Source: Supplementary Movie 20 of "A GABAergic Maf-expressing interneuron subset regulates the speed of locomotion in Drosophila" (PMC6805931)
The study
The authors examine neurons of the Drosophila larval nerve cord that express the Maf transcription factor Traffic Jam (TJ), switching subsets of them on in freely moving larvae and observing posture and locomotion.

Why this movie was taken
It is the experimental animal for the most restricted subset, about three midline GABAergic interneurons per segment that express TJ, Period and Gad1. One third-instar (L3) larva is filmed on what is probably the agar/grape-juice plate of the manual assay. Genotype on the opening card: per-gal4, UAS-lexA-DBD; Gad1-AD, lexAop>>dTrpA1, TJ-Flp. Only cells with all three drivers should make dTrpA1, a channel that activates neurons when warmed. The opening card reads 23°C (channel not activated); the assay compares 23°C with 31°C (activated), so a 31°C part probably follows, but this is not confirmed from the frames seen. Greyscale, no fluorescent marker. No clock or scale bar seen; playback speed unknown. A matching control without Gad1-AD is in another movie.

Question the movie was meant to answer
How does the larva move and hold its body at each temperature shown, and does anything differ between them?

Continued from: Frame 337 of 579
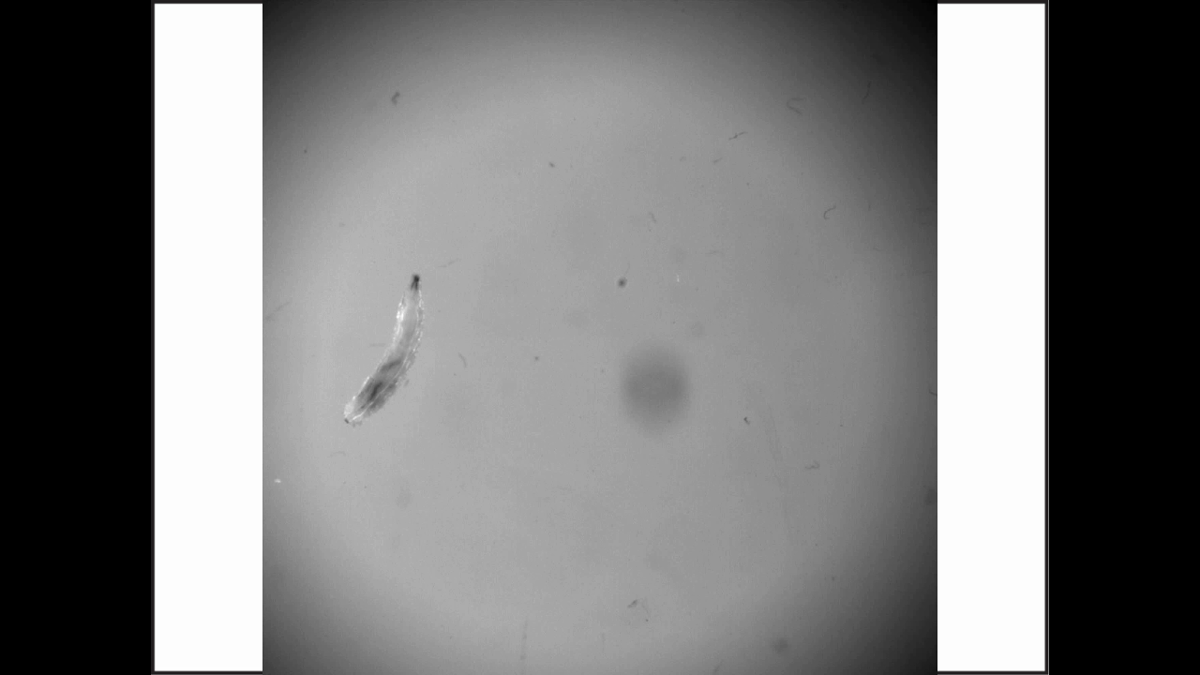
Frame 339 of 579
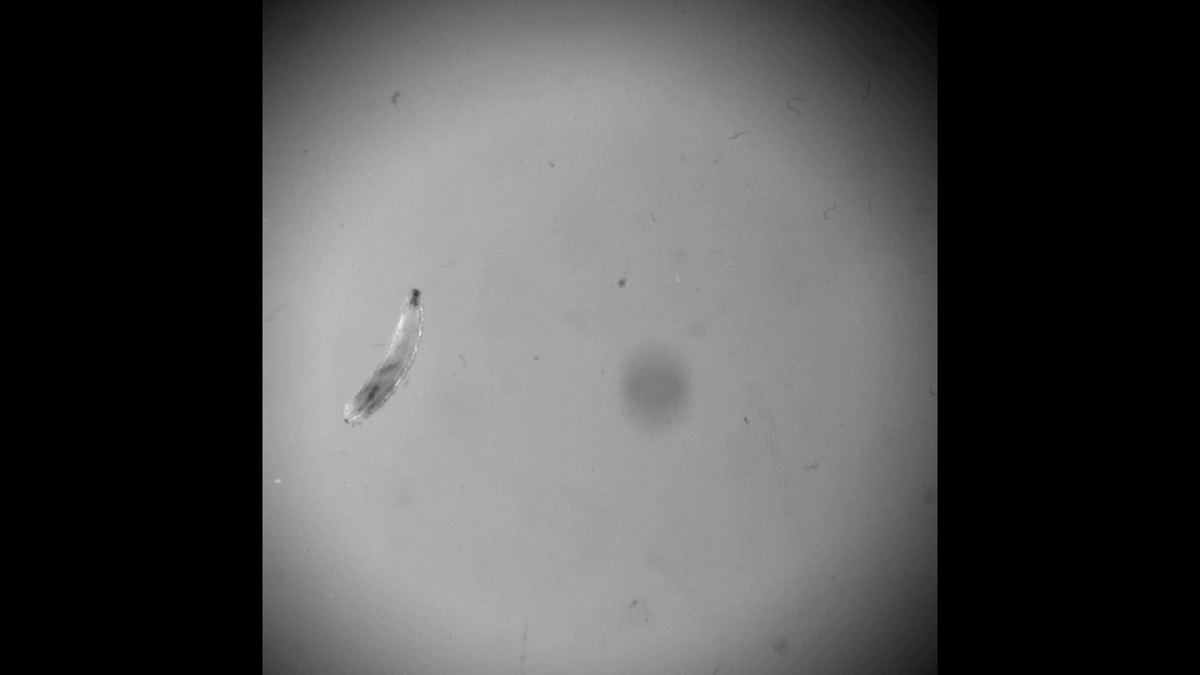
At 31°C the larva pulls its head back toward an anchored tail. Over two frame steps the dark mouthparts retreat steadily, shortening the body by about a tenth, while the tail tip and the gut contents in the rear half barely move. The front segments probably shorten through their longitudinal muscles, and the body fluid they displace fills out the front half, whose folded side becomes smoother and rounder. The bend remains, and the body is not tightly curled.

In the 23°C baseline, shortening came mostly from the tail advancing behind a stalled head, so this head-led withdrawal is a different pattern. The driven GABAergic neurons might favour it, perhaps by restraining cells that normally limit front-end contraction. However, a backward wave, a hunch-like response to heat or an ordinary head withdrawal could begin the same way. One small retraction cannot separate these, nor show whether forward strides have stopped.

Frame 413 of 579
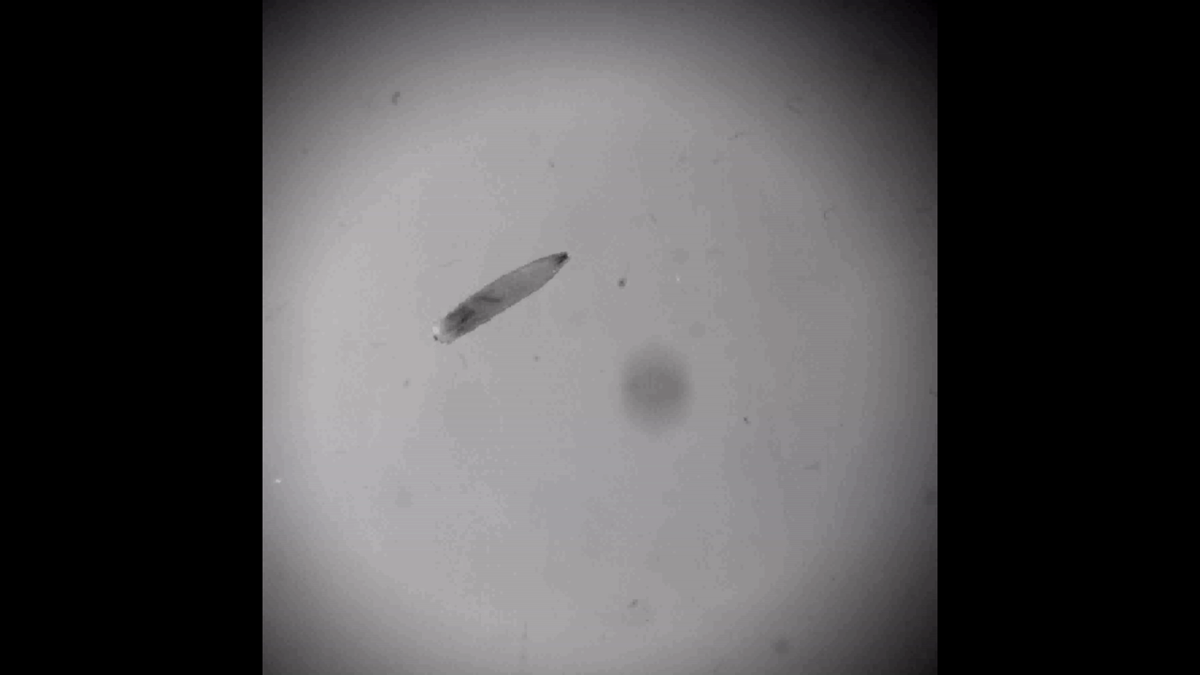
With the midline GABAergic neurons expected to be driven at 31°C, the larva turns by sweeping its head over an anchored tail and then strides, but with a break in its rhythm. The front segments swing within about six frames from their earlier bend to some 40° on the opposite side, probably as longitudinal muscle drive switches sides, and the tail does not move until the sweep is over. The withdrawal in the last note now looks like a prelude to this head sweep, rather than a backward wave or lasting hunch. The rear then follows in two steps, and the body straightens on a heading rotated by about 30°.

Next the tail stays almost still for about 14 frames, as long as a whole stride at 23°C, while the head creeps ahead and the body lengthens. Three strides follow, 12-13 frames apart and slightly shorter than at 23°C. Propulsion and recovery from bending therefore remain intact, but the start of a stride can be delayed.

The tail advances about three-quarters of a body length, at roughly two-thirds of the baseline pace per frame. The sweep and the stall account for most of this. Extra inhibition might delay the next wave; ordinary exploration, individual variation or a different playback speed could also contribute, whereas warmth alone would be expected to speed crawling.

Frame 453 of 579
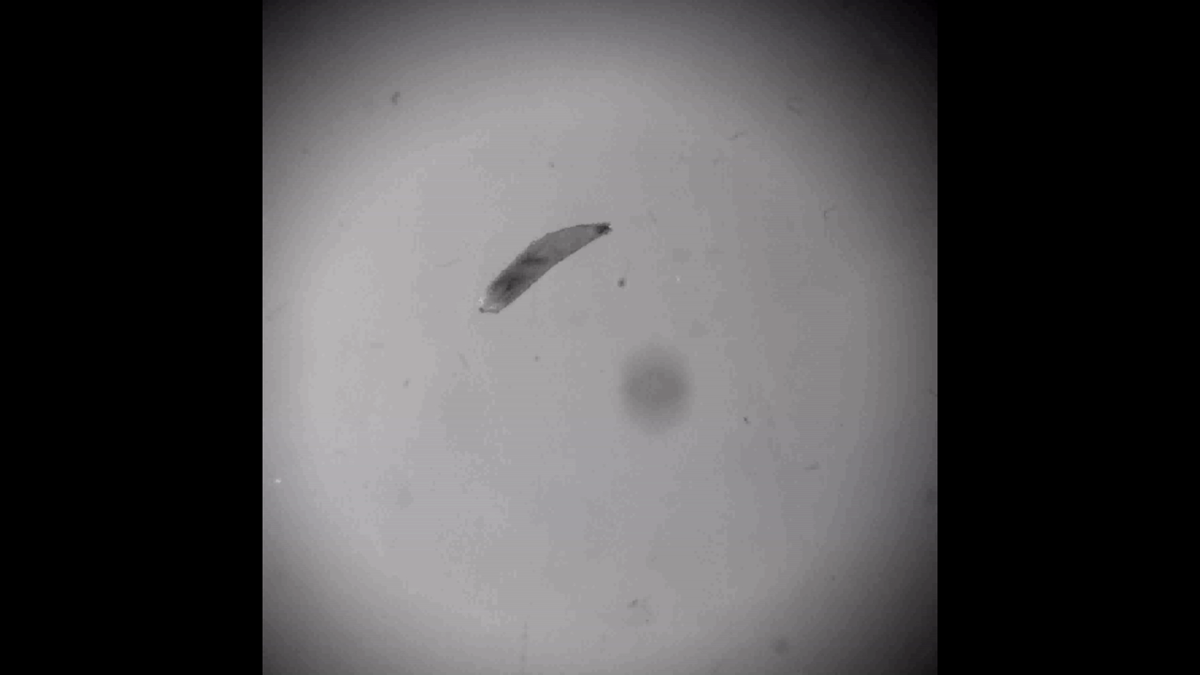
At 31°C the larva makes two head sweeps of about 40° in opposite directions, and its rear makes no visible advance during either swing. With the tail in place, the front segments first bend sharply to one side, probably because longitudinal muscles there shorten more. While the bend is held, the tail steps forward behind a nearly stalled head, so forward propulsion still works. The tail next holds still for nearly 20 frames, longer than a whole 23°C stride, while the front swings to the other side and extends, and then steps once more. The opposite sweeps nearly cancel: the head-to-tail axis ends almost unchanged, with a smooth bend remaining.

The tail gains about a third of a body length in two steps, at a little over half of the baseline pace per frame. Sweeping and stepping take turns here, matching the two alternating programs described for larval turning: waves along the body for propulsion, and one-sided contraction of the front segments for sweeping [PMC3156121]. Driving the GABAergic interneurons might shift the balance from running toward sweeping. Ordinary exploration could do the same, and one animal cannot separate these; warmth alone usually makes turning rarer, not more frequent. No tight curl or hunch has appeared.

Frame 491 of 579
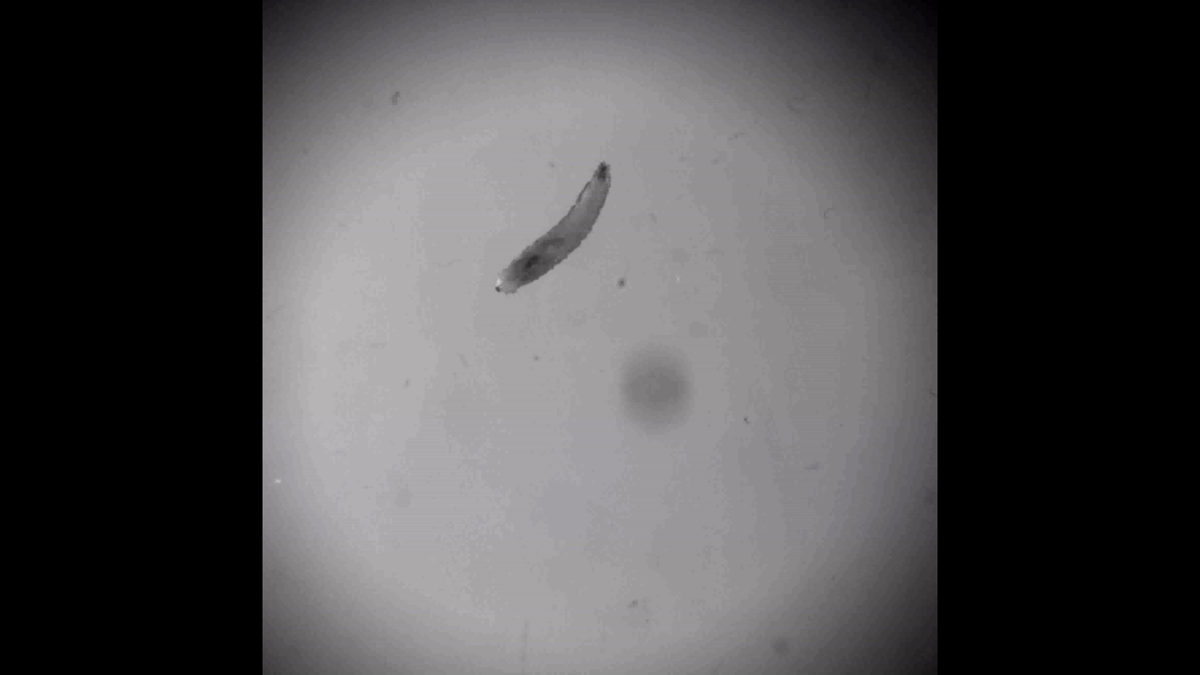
With dTrpA1 expected to be driving the midline GABAergic neurons, the larva almost stops running and sweeps its head repeatedly from side to side. The front segments first swing past straight to the opposite side, giving the body a shallow S. They then swing back as the tail makes its one clear step. Next the head pulls back and hooks sharply, by about 60°, toward the original side, which is the strongest bend so far. Within a few frames it reverses through straight to the other side, pulling in briefly before extending, and the bend spreads into mid-body and is held to the end. The tail stays still for all of this last exchange, about 25 frames or nearly two 23°C strides. Longitudinal muscle drive probably switches sides several times in the front segments.

The tail gains only about a sixth of a body length, roughly a third of the baseline pace per frame, while the head-to-tail axis rotates about 20°. The body shortens briefly when the head pulls in and re-extends each time, so the front muscles work strongly and fast and there is no lasting hunch. Extra GABA might delay the start of the next forward wave; a spontaneous bout of searching could look the same.

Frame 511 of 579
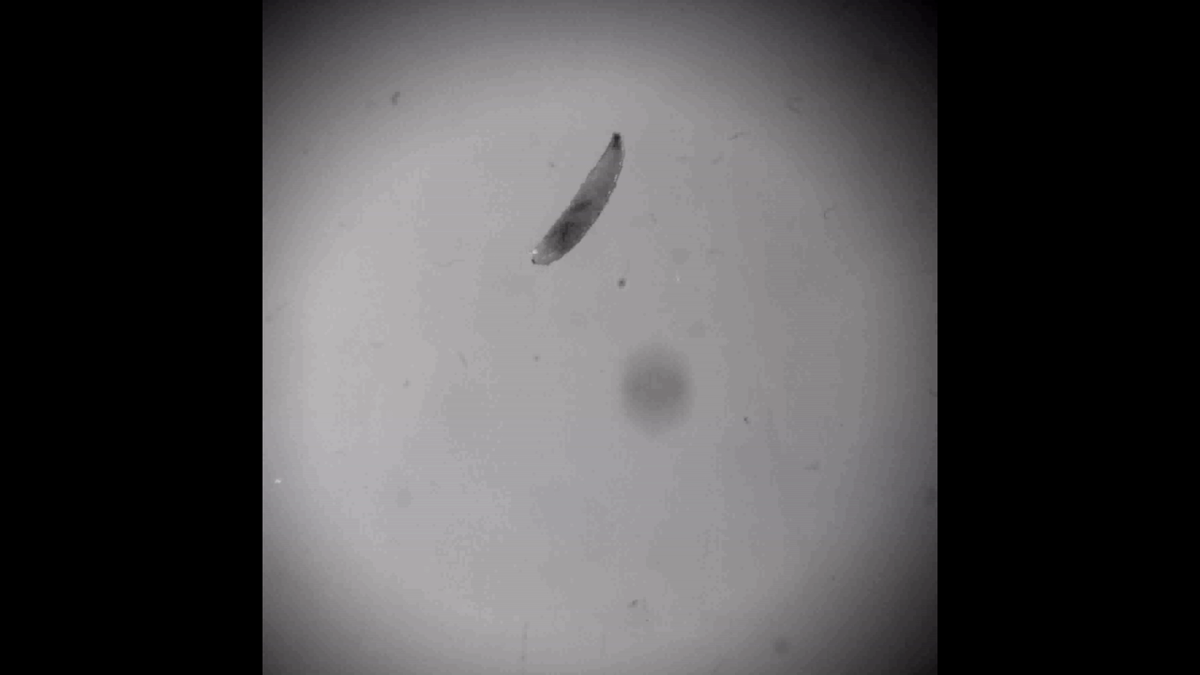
The larva resumes forward striding at 31°C, and the bend it was holding becomes a turn. The head first reaches slightly forward with the tail in place, then the tail makes a large step while the head stalls. This shortens the body, and the folded inner side fills out, probably as displaced body fluid pushes on the wall. Both ends creep forward and nearly stop before advancing together again, about 12 frames after the first step. The bend becomes shallower as the rear lines up behind the front, rotating the head-to-tail axis by 7-10° toward the side of the last sweep. Waves that bring the rear segments into line with a bent front are the known way larvae complete a turn after a head sweep [PMC3156121].

No new head sweep interrupts this run. The tail gains just over a quarter of a body length in two strides, back near the 23°C pace per frame, so the shift to sweeping described in the last note was an episode rather than a progressive loss of running. If the midline GABAergic neurons are firing continuously, their output still permits baseline-like strides; any effect on timing is more likely on how often runs are interrupted, though ordinary exploration remains possible.

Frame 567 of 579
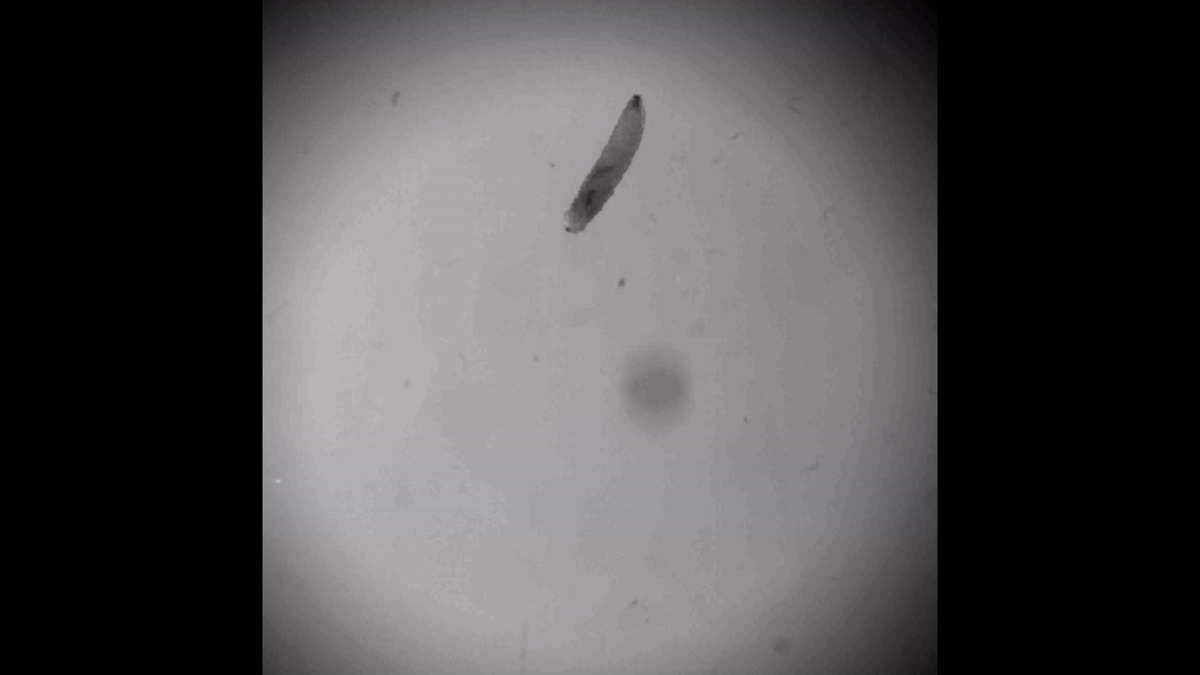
With the midline GABAergic neurons expected to be driven by dTrpA1, the larva again breaks off running to search with its head, and does so twice. It first straightens as the rear follows. The head then pulls back over a nearly still tail, blunting the front and shortening the body by about a tenth, before the front segments bend sharply, by about 40°, away from their earlier bend. They swing back past straight and extend, and the tail makes one small step. After a pause the front bends again to the same side as the tail makes another small step; the head pulls back a second time, and the front swings to the original side and is held bent by nearly 30°. Longitudinal muscle drive probably switches sides with each swing. This repeated withdrawal-then-sweep order strengthens the reading of the first 31°C withdrawal as a prelude to sweeping.

The tail gains less than a third of a body length, around a third of the baseline pace per frame, and its two clear steps are about half the usual size and more than 20 frames apart. Running therefore alternates with sweeping at 31°C, and the last run was only a temporary recovery. Extra GABA might interrupt, delay or weaken forward waves while sparing the front muscles' ability to bend and extend; ordinary exploration is the main alternative. There is still no sustained curl or hunch.

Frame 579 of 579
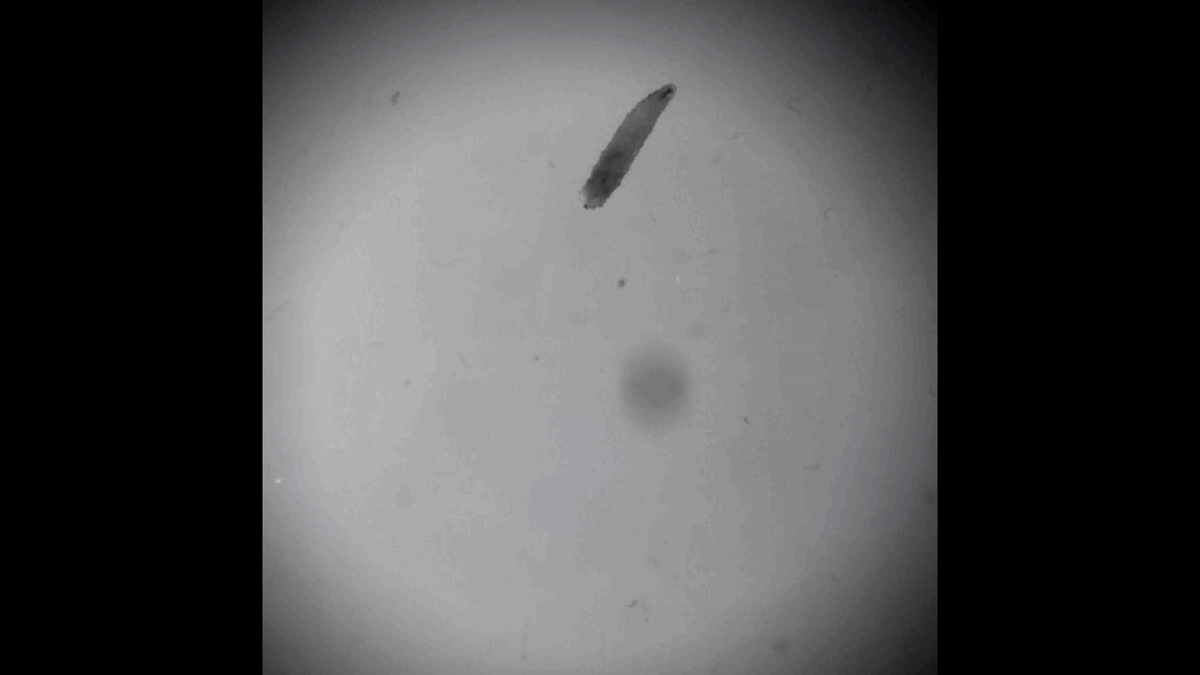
At 31°C the larva ends the movie still striding, with one more brief head sweep. The head first reaches forward over a nearly still tail, then the tail begins to catch up as the head gives back a little ground, shortening the body. Both ends next advance together as the front segments begin bending to the opposite side. The bend sharpens while the tail nearly stops, then partly relaxes, probably as longitudinal muscle drive evens out between sides. The sweep begins during an advance rather than after a clear withdrawal over a still tail, so that withdrawal is not a required prelude to sweeping.

The tail gains about a fifth of a body length in one full-sized stride, slightly above the 23°C pace per frame, and the axis rotates 7-9° toward the sweep.

Across the 31°C footage the larva keeps its extended posture and can still stride, but its steps come irregularly, 10-31 frames apart instead of every 14 or so, because sweeps and stalls interrupt them. In the matching control without Gad1-AD, the 31°C larva runs almost straight with a stride about every 10 frames. The interruptions therefore fit an effect of driving these GABAergic neurons better than an effect of warmth, though one larva per condition cannot prove it.

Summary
From other work, segmental motor neurons drive larval crawling as tail-to-head muscle waves against pressurised body fluid, timed by interneurons. Here, about three midline GABAergic interneurons per segment should carry dTrpA1, largely closed at 23°C and open at 31°C; the movie shows behaviour, not their firing.

At 23°C the larva lies extended (frames 73-75), then makes 14 strides (75-263), one about every 14 frames and each about a fifth of a body length, as in a larva whose waves follow one another steadily. One clear head sweep (119-126) and two small steering bends do not interrupt this rhythm. The new card is seen at frame 265. At 31°C the larva stays extended but withdraws its head over an anchored tail (337-339), sweeps, then strides with a stall (339-413). Repeated sweeps over a still tail interrupt running (413-491), a sweep-free run of two strides follows (491-511), two withdrawal-and-sweep bouts return (511-567), and the larva ends striding with one brief sweep (567-579). The driven neurons probably alter how often forward waves start or are interrupted, while the muscles still bend and extend.

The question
Largely answered for this one recording per temperature. At 23°C the larva holds an extended, gently bending body and crawls steadily, gaining about 2.8 body lengths over frames 75-263. At 31°C its posture is similar, with no sustained curl, hunch or paralysis (337, 453, 579), but it gains only about 2.0 body lengths over frames 339-579, roughly 55-60% of the baseline pace per frame. Its 13 tail steps are irregular, 10-31 frames apart, and the tail is nearly still in about half of the frames, compared with under a fifth at 23°C. Interrupting sweeps (413-491, 511-567) account for much of this; the runs at 491-511 and 567-579 return to near-baseline pace.

Warmth alone is an unlikely cause. In the matching control without Gad1-AD, strides come about every 16 frames at 23°C, with large head sweeps, but about every 10 frames at 31°C along a nearly straight path. Wild-type second-instar larvae likewise crawl faster and turn less as temperature rises to 30°C [PMC10641456]. The experimental larva changes the other way. The comparison is still of single short recordings, with unknown playback speed, possibly different animals at the two temperatures, and ordinary bouts of searching visible in the control at 23°C.

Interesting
First, even within runs at 31°C the strides stay mostly 12-14 frames apart, as at 23°C, whereas the control's interval shortens by over a third. Driving the GABAergic neurons might cancel the usual speeding by warmth as well as interrupt runs. Other GABAergic interneurons are already known to set the pause between waves [PMC10409504]. Confidence is moderate for the pattern, low for the cause. Tracking many larvae at a known frame rate would separate stride interval from pauses.

Second, the rear often halts during sweeps at 31°C (431-449, 470-494), whereas at 23°C it keeps stepping during the clear sweep (119-126). Larvae are known to alternate between waves and head sweeping [PMC3156121], so the neurons might favour the switch to sweeping, although the last sweep (567-579) starts during an advance. Confidence is low; calcium imaging of motor neurons in isolated nerve cords during activation could test it.

Third, the head sometimes withdraws over a still tail before a sweep (337-339, 471-475, 518-526, 557-561), a pattern not clear at 23°C. It might be heat avoidance or altered front-segment inhibition. Confidence is low; optogenetic activation without warming would distinguish these.

